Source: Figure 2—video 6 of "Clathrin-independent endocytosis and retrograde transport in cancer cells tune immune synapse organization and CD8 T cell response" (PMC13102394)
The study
The authors examine how adhesion molecules found at the immune synapse are taken up and trafficked in cancer cells, and whether this affects the response of CD8 T cells. One focus is endophilin A3 (EndoA3), a membrane-curvature protein involved in clathrin-independent endocytosis.

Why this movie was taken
To observe EndoA3 together with the adhesion molecule ICAM1 live at the plasma membrane. The cells are LB33-MEL human melanoma cells, which lack detectable EndoA3 of their own, stably expressing EndoA3-GFP (green) and transiently transfected with ICAM1-mScarlet (red); no other treatment is stated. Imaging is live-cell TIRF, which shows only fluorescence at or very near the membrane facing the glass, at 37°C, one frame per second for 2 min. The printed clock reads min:s, 00:00 to 02:00. Left: the full field; right: an enlargement of the white-boxed region. Scale bar 10 µm (left panel). The file repeats frames: about 122 of 363 are distinct.

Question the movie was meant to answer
How are the EndoA3 and ICAM1 signals arranged relative to each other at the cell surface, and how, if at all, does each change over time?

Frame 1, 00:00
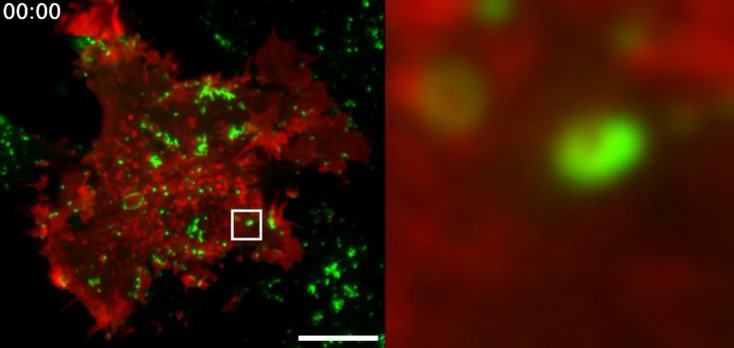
The melanoma cell displays ICAM1 over its adherent surface, while EndoA3 gathers at discrete membrane sites where uptake could begin. ICAM1 is a transmembrane adhesion molecule that binds LFA-1 on T cells, so the amount and placement of it at the surface can affect how firmly a CD8 T cell engages. EndoA3 is cytosolic. In other work, its BAR domain senses and bends membrane, its SH3 domain recruits partners, and it helps form clathrin-independent carriers for selected cargoes. These cells lack their own EndoA3, so the tagged protein supplies this machinery, and the movie asks whether ICAM1 enters these sites and leaves with them.

At the start, ICAM1 fills the membrane out to its ruffled, spiky edges and also forms many small puncta. EndoA3 is confined to spots, irregular clusters and an occasional ring; neighbouring cells show EndoA3 spots with little or no ICAM1, probably because they were not transfected. In the enlargement, EndoA3 forms a crescent about 1 µm across, with some ICAM1 signal in its weaker side and notch, and a fainter round patch nearby carries both proteins. The crescent could be EndoA3 partly wrapping a curved membrane or a cluster of unresolved sites. A single frame shows overlap, not uptake.

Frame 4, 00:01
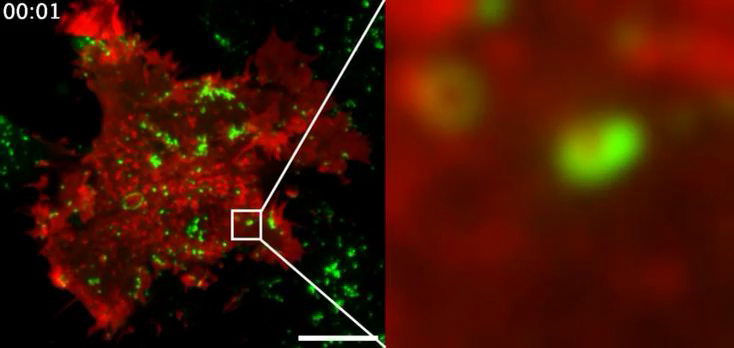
Neither protein visibly leaves the membrane in this second. The EndoA3 crescent keeps its position and open-sided shape, as do the larger ring and the branched clusters elsewhere in the cell, so these assemblies outlast a second and are held in place rather than drifting. Individual EndoA3 molecules could still be exchanging with the cytosol, which this signal cannot show.

ICAM1 remains in the crescent's notch and weaker side. Its signal jumps by about 15% over the whole cell at once while EndoA3 does not, which is too fast and too uniform for delivery of new ICAM1 and is probably the mScarlet label responding to the light. In the neighbouring mixed patch, EndoA3 forms a faint ring slightly weaker in its centre, with ICAM1 stronger toward one side rather than centred in it. That could be a scaffold around a curved piece of membrane, although the contrast is small. Uptake would be supported if both signals later faded together at one of these sites.

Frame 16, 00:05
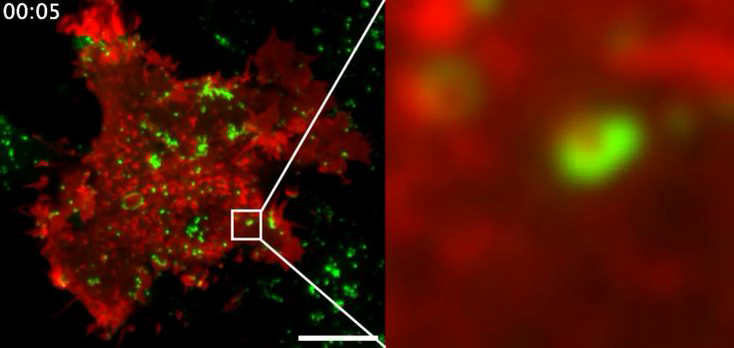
EndoA3 stays assembled at its sites over these four seconds, while ICAM1 in the membrane around them shifts slightly from second to second. The crescent neither moves nor dims, and its open side, where ICAM1 sits, looks a little more sharply notched by 00:05. A stable EndoA3 scaffold beside a small ICAM1-containing area would fit this, but so would a curved membrane fold or neighbouring clusters that cannot be resolved, and nothing shows cargo leaving.

In the nearby mixed patch, EndoA3 keeps its faint ring, with the paler centre still visible to about 00:04 and its amount falling only slightly. ICAM1 strengthens toward the side facing an adjacent ICAM1-rich area rather than in the middle, so the ring encloses membrane without a clear ICAM1 core and partly overlaps the richer area beside it. ICAM1 signal keeps climbing slowly over the whole cell, so brighter ICAM1 at any one site is not by itself recruitment. Across the cell, the large EndoA3 ring and branched clusters persist.

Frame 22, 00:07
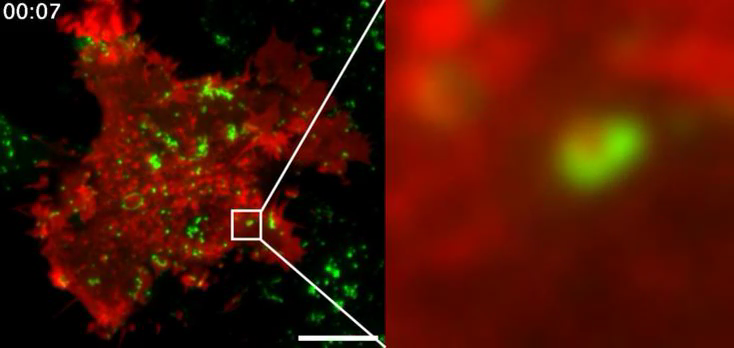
EndoA3 stays assembled at the crescent, but its signal drops by about a sixth at 00:06 and has not recovered by 00:07. The open side fills in at 00:06 and is notched again a second later, with ICAM1 still in it, so the scaffold probably kept its shape throughout. EndoA3 spots across the cell lose a similar fraction of their contrast in the same second, so most of this dimming probably comes from a small change in focus or in the distance between membrane and glass, not from release at this site. With ICAM1 remaining in place, this is not the joint loss expected of a departing carrier.

In the mixed patch, EndoA3 falls further than elsewhere, by about a quarter, and its paler centre can no longer be made out, so part of that loss may be local. A very faint EndoA3 spot beside the crescent weakens too, but signals this dim are the most easily lost to a focus shift. The larger EndoA3 ring and branched clusters persist.

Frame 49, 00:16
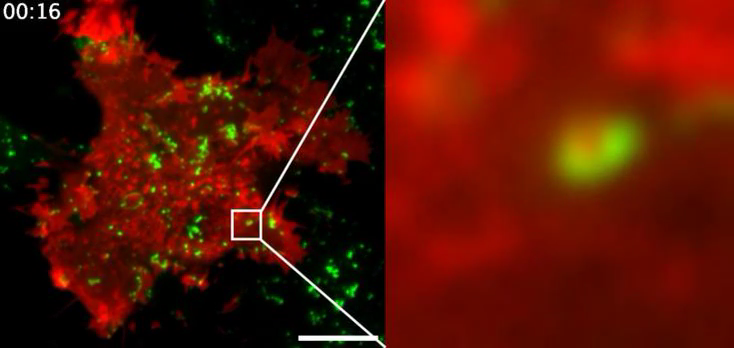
The crescent holds ICAM1 while slowly losing a little EndoA3. EndoA3 there falls by less than a tenth between 00:07 and 00:16, roughly evenly over both arms, while EndoA3 spots across the cell hold their contrast, so this small loss is probably local exchange rather than focus. ICAM1 in the notch looks stronger by 00:16, but the membrane around it and the whole cell brighten as well, and its enrichment over the neighbouring membrane stays about 1.6-fold. The more mixed look therefore does not show ICAM1 being gathered. The assembly stays put, and cargo has not visibly left.

Near the adjacent ICAM1-rich membrane, a faint EndoA3 signal returns from 00:08 and becomes an elongated patch by 00:13, suggesting local recruitment or membrane moving closer to the glass. The mixed patch does the opposite and loses about a quarter more of its EndoA3, fading to a pale disc. This could be a scaffold dissolving without any visible loss of ICAM1.

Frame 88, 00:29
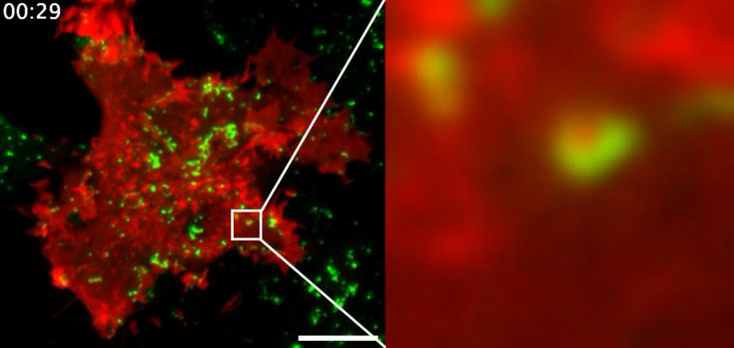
The cell is recruiting EndoA3 to new or previously weak sites while the crescent holds steady. The mixed patch stays faint through 00:22, gains EndoA3 within about two seconds to more than twice its former amount, mostly on one side, then tightens into a brighter, elongated spot by 00:29. ICAM1 still overlaps it along the flank facing the ICAM1-rich membrane. The crescent does not brighten in step, so a focus change is unlikely; EndoA3 is probably assembling on membrane that already carried ICAM1, although local movement of the membrane toward the glass is possible. A second EndoA3 spot brightens nearby, and a branched cluster in the cell centre extends into a longer chain around 00:24.

The crescent keeps ICAM1 in its notch, at its strongest so far, with EndoA3 around the closed side. Its EndoA3 has declined only slightly further and the shape is intact, so slow exchange in a lasting scaffold fits better than disassembly. The large ring also persists, with EndoA3 beginning to concentrate at points along its rim. No site shows both proteins leaving together.

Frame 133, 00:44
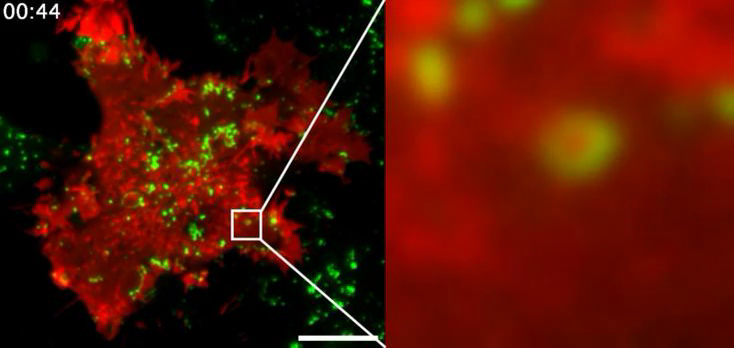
EndoA3 at the crescent rearranges abruptly from an open scaffold into a closed ring around ICAM1. The crescent keeps its shape to 00:37; one second later EndoA3 spans the formerly open side, and by 00:39 it leaves an ICAM1-containing centre. The brightest arm loses EndoA3 as the gap fills, so the protein has probably redistributed or exchanged around a curved membrane. The site also loses part of both proteins: between 00:29 and 00:44 EndoA3 falls by about a quarter and the local ICAM1 excess by a similar fraction, while both labels hold steady over the rest of the cell. A bud narrowing, starting to move inward or shedding part of its membrane could do this, but so could some ICAM1 escaping sideways or a local change in membrane height. Most of the ICAM1 is still there, so uptake has not been shown.

EndoA3 meanwhile strengthens in the mixed patch, which contracts from an elongated streak into a compact spot between 00:36 and 00:41, still overlapping ICAM1. Bleaching or defocus alone cannot explain these opposite changes. The large ring persists, and a bright EndoA3 cluster grows on one flank of it.

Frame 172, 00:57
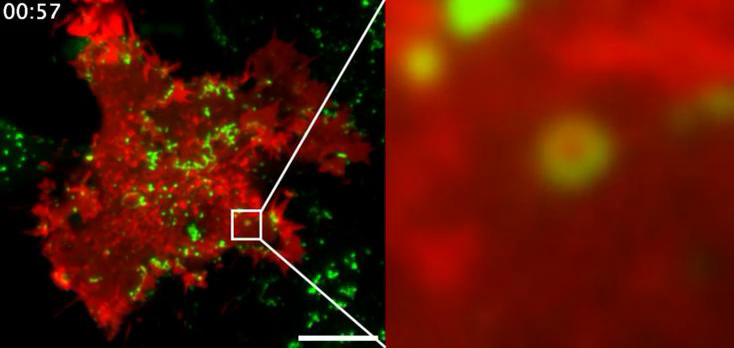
EndoA3 evens out around the ICAM1-containing centre, and the assembly then holds. The brighter arm loses EndoA3 by about 00:48, leaving a dimmer but nearly symmetrical ring; from there to 00:57 the ring neither shrinks nor fades further, and its rim looks slightly sharper at the end. A scaffold encircling a rounded bud or a tubule seen end-on would fit this. At about 0.7 µm across, though, it is wider than a typical small carrier, so a ring of unresolved sites remains possible. The partial loss seen while the ring closed has stopped, and the remaining ICAM1 has not left.

Near the ICAM1-rich membrane, an EndoA3 spot brightens from about 00:44 and merges by 00:54 with a second, brighter cluster. That cluster was already bright just outside the enlarged region and slides in, so movement along the membrane accounts for at least part of the increase, and fresh recruitment for perhaps the rest. The mixed patch dims and partly recovers, still overlapping ICAM1. In the cell centre, EndoA3 clusters link into a more continuous chain, now well over 10 µm long.

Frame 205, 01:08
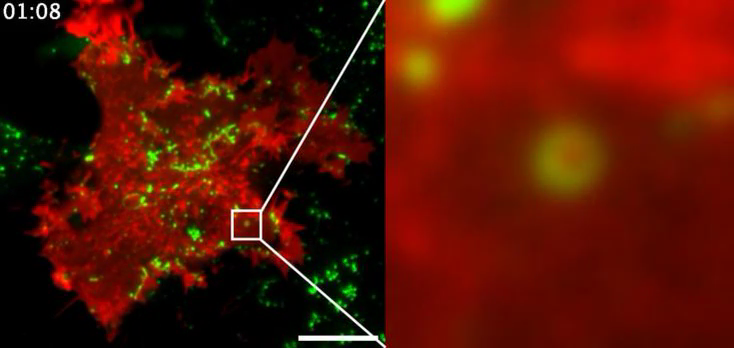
EndoA3 keeps its ring around the ICAM1-containing centre for another 11 seconds, so the closed assembly has now lasted about half a minute without constricting or visibly releasing its remaining cargo. For the related adhesion molecule CD166/ALCAM, EndoA3 spots that usually last under 30 s become much longer-lived where cargo is clustered (PMC7081352), and the ICAM1 here could be steadying this scaffold in the same way. The centre blurs around 01:04 and is clear again by 01:06. By 01:08 it sits off-centre, with the EndoA3 rim thicker on the side away from the ICAM1-rich membrane, perhaps because a curved membrane is tilted or EndoA3 is unevenly distributed. The ring and mixed patch shift slightly together although the cell as a whole does not move that way, so this patch of membrane or its cortex is probably sliding locally.

ICAM1 in the surrounding membrane is much more changeable: a nearby patch stretches by 01:00, then spreads out and fades, probably through lateral flow or changes in membrane height. ICAM1 at the ring outlasts these fluctuations, consistent with local retention, although exchange is invisible here. The intense EndoA3 cluster shrinks at the edge of the enlargement but stays bright just beyond it in the whole-cell view, so it is moving away rather than disassembling.

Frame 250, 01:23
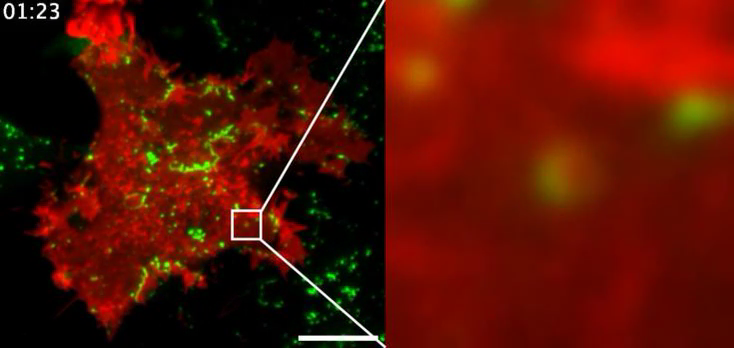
The EndoA3 ring begins to disassemble while its ICAM1 stays behind. EndoA3 first piles up on one flank between about 01:11 and 01:15, the flank away from the ICAM1-rich membrane, with no increase in total amount, so the scaffold is rearranging rather than growing. The total then falls from about 01:16 and drops by roughly a third between 01:20 and 01:23, leaving EndoA3 as an arc on one flank and ICAM1 on the other. Loss from one side first suggests that the scaffold is coming apart, or that a tilted bud or tubule is changing its angle to the glass. ICAM1 at the site stays close to its earlier level, which does not fit a carrier moving inward as a whole.

Focus change or bleaching alone is an unlikely cause, because a weak EndoA3 patch beside the ICAM1-rich membrane strengthens into a compact spot over the same seconds. Elsewhere in the enlargement, a small mixed spot loses EndoA3 and becomes more ICAM1-dominated, while the long central chain persists, so turnover still differs from site to site.

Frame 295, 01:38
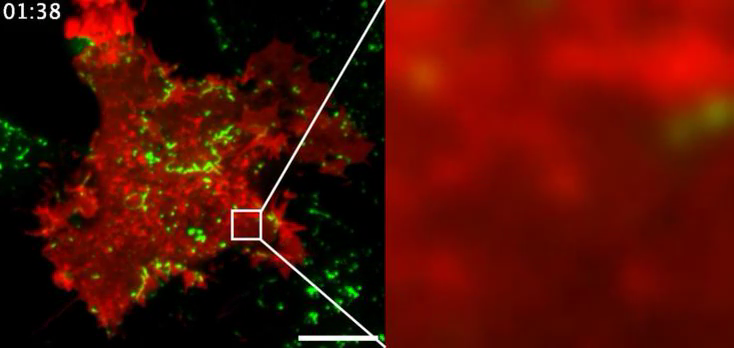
The melanoma cell loses EndoA3 from the tracked site, but the concentrated ICAM1 stays. EndoA3 drops steeply to a faint remnant by 01:29 and reaches background by about 01:34, while the small ICAM1 spot keeps an almost constant level, about 1.5 times that of the membrane around it, through 01:38. The two proteins therefore do not leave together. If an ICAM1-carrying bud had moved inward, ICAM1 should have dimmed with its scaffold or within moments of it, so this looks more like the scaffold coming apart in place and leaving ICAM1 still clustered at the surface.

What holds the ICAM1 together without visible EndoA3 is unknown; the membrane may stay curved, or other partners or the underlying cortex may retain it. By 01:38 the spot lies at the end of branching strands of ICAM1, so it may be linked to the shifting surface pool.

The neighbouring mixed spot dims but survives, and EndoA3 beside the ICAM1-rich membrane weakens and stretches. The central chain persists, so the loss of EndoA3 at the tracked site is mainly local.

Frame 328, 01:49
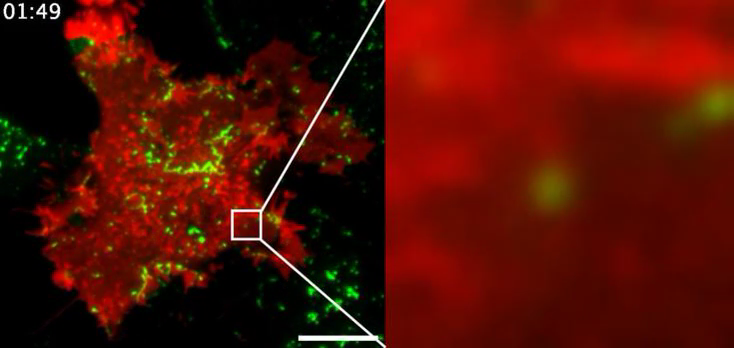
The melanoma cell assembles EndoA3 afresh beside the ICAM1 spot, and the ICAM1 then disappears. The spot is still clear at 01:42. A faint EndoA3 signal appears on it at 01:43 and rises sharply one second later, centred about 0.25 µm to the side away from the ICAM1-rich membrane; in that same second the ICAM1 enrichment drops, and it is nearly gone by 01:49. EndoA3 meanwhile shifts back toward the old site as a compact spot about 0.4 µm across. One protein rises as the other falls, so a change in focus or membrane height cannot explain both.

The timing would suit new EndoA3 helping to cut off or pull in a small ICAM1-bearing carrier; in other work, endophilin scaffolds can sever membrane tubes as these are pulled (PMC5576516). EndoA3 itself does not leave, however, and the ICAM1 could equally have dispersed into the surrounding membrane, so uptake is not shown. The neighbouring mixed spot loses much of its remaining EndoA3 by 01:49, while EndoA3 beside the ICAM1-rich membrane strengthens, so these changes remain local.

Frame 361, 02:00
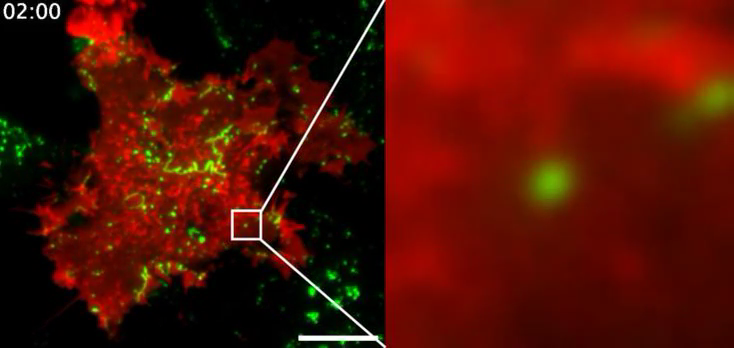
The melanoma cell keeps adding EndoA3 to the re-formed site without concentrating ICAM1 there. EndoA3 rises by about half from 01:50 to about 01:58, then holds to 02:00, while the spot stays compact and in place. ICAM1 remains close to the level of the surrounding membrane, so the balance shifts toward EndoA3. The scaffold is probably loading from the cytosol, either before cargo gathers or with little ICAM1 cargo. Movement toward the glass is less likely, since it should raise ICAM1 too.

The EndoA3 cluster beside the ICAM1-rich membrane changes little, so recruitment is local. The central chain and large ring also persist, showing that long-lived assemblies coexist with sites that turn over within seconds.

Over the two minutes, EndoA3 bordered and then encircled ICAM1, both fell partly as the ring closed, and EndoA3 later came apart while ICAM1 stayed for about fifteen seconds. The ICAM1 vanished only as EndoA3 returned. That order fits either a carrier leaving late or ICAM1 dispersing, and the movie ends before the new scaffold's fate is known.

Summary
ICAM1 spreads through the melanoma cell's adherent membrane as a shifting pool with local enrichments. EndoA3, a cytosolic protein known from other work to sense and bend membrane, assembles there in discrete clusters. At the tracked site, an EndoA3 crescent about 0.9 µm long cups an ICAM1 spot at 00:00. Between 00:37 and 00:39 the crescent closes abruptly into a ring about 0.7 µm across with ICAM1 in its centre, and over 00:29–00:44 the site loses about a quarter of its EndoA3 and of its excess ICAM1. The ring then holds until about 01:15, when EndoA3 gathers on one flank and begins to fall; it drops steeply from 01:20 and reaches background by about 01:34. The remaining ICAM1 spot stays nearly constant through 01:42. It disappears between 01:43 and 01:49, just as EndoA3 reassembles within about 0.25 µm and stays bright to 02:00. Neighbouring sites gain and lose EndoA3 on their own schedules, so the cell probably controls assembly locally. The sequence fits a scaffold that gathers around cargo, comes apart and re-forms, but no carrier was seen entering the cell. ICAM1 signal also rises by about 40% over the whole cell in the first 20 s; the same early rise occurs in other recordings of the study, so it is probably the label responding to illumination and not ICAM1 delivery.

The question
The movie answers the question partly. The arrangement is fairly clear: EndoA3 borders ICAM1 at the tracked site (00:00–00:37), then encircles it (00:38 to about 01:20). Many EndoA3 sites show no obvious ICAM1 enrichment, and most ICAM1 lies outside them. The changes are also visible, but the two proteins do not simply disappear together: both fall partly as the ring closes, EndoA3 is then lost between about 01:16 and 01:34 with ICAM1 left behind, and ICAM1 is lost at 01:43–01:49 while EndoA3 rises. What remains unclear is whether ICAM1 was internalised at either step, because in-place disassembly, lateral spread or a local change in membrane height could look similar. One enlarged site cannot show how common the sequence is.

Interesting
1. EndoA3 clusters in the cell centre link into longer, branched chains, from about 5 µm at the start to well over 10 µm by 00:57, and still present at 02:00. EndoA3 may be coating membrane tubules, perhaps promoted by overexpression. I am confident of the elongation but not of tubules. Correlative electron microscopy and cells with lower or endogenous EndoA3 levels would test this.

2. The ICAM1 spot survives for about fifteen seconds after EndoA3 has mostly gone, then vanishes within seconds of EndoA3's return beside it. The second burst may help release an ICAM1 carrier, or it may coincide by chance with ICAM1 dispersing. I am confident of the order and unsure of the cause. Aligning many sites on the moment of EndoA3 return, with a pH-sensitive tag on ICAM1 to report internalisation, would test it.

3. A faint EndoA3 ring, roughly 2–3 µm across, persists through the movie, with a bright cluster growing on one flank, while small spots turn over. It could outline a membrane fold or a large vacuole touching the membrane. Its persistence is fairly certain; its identity is not. A membrane dye with three-dimensional imaging could identify it, and photobleaching could measure its EndoA3 exchange.

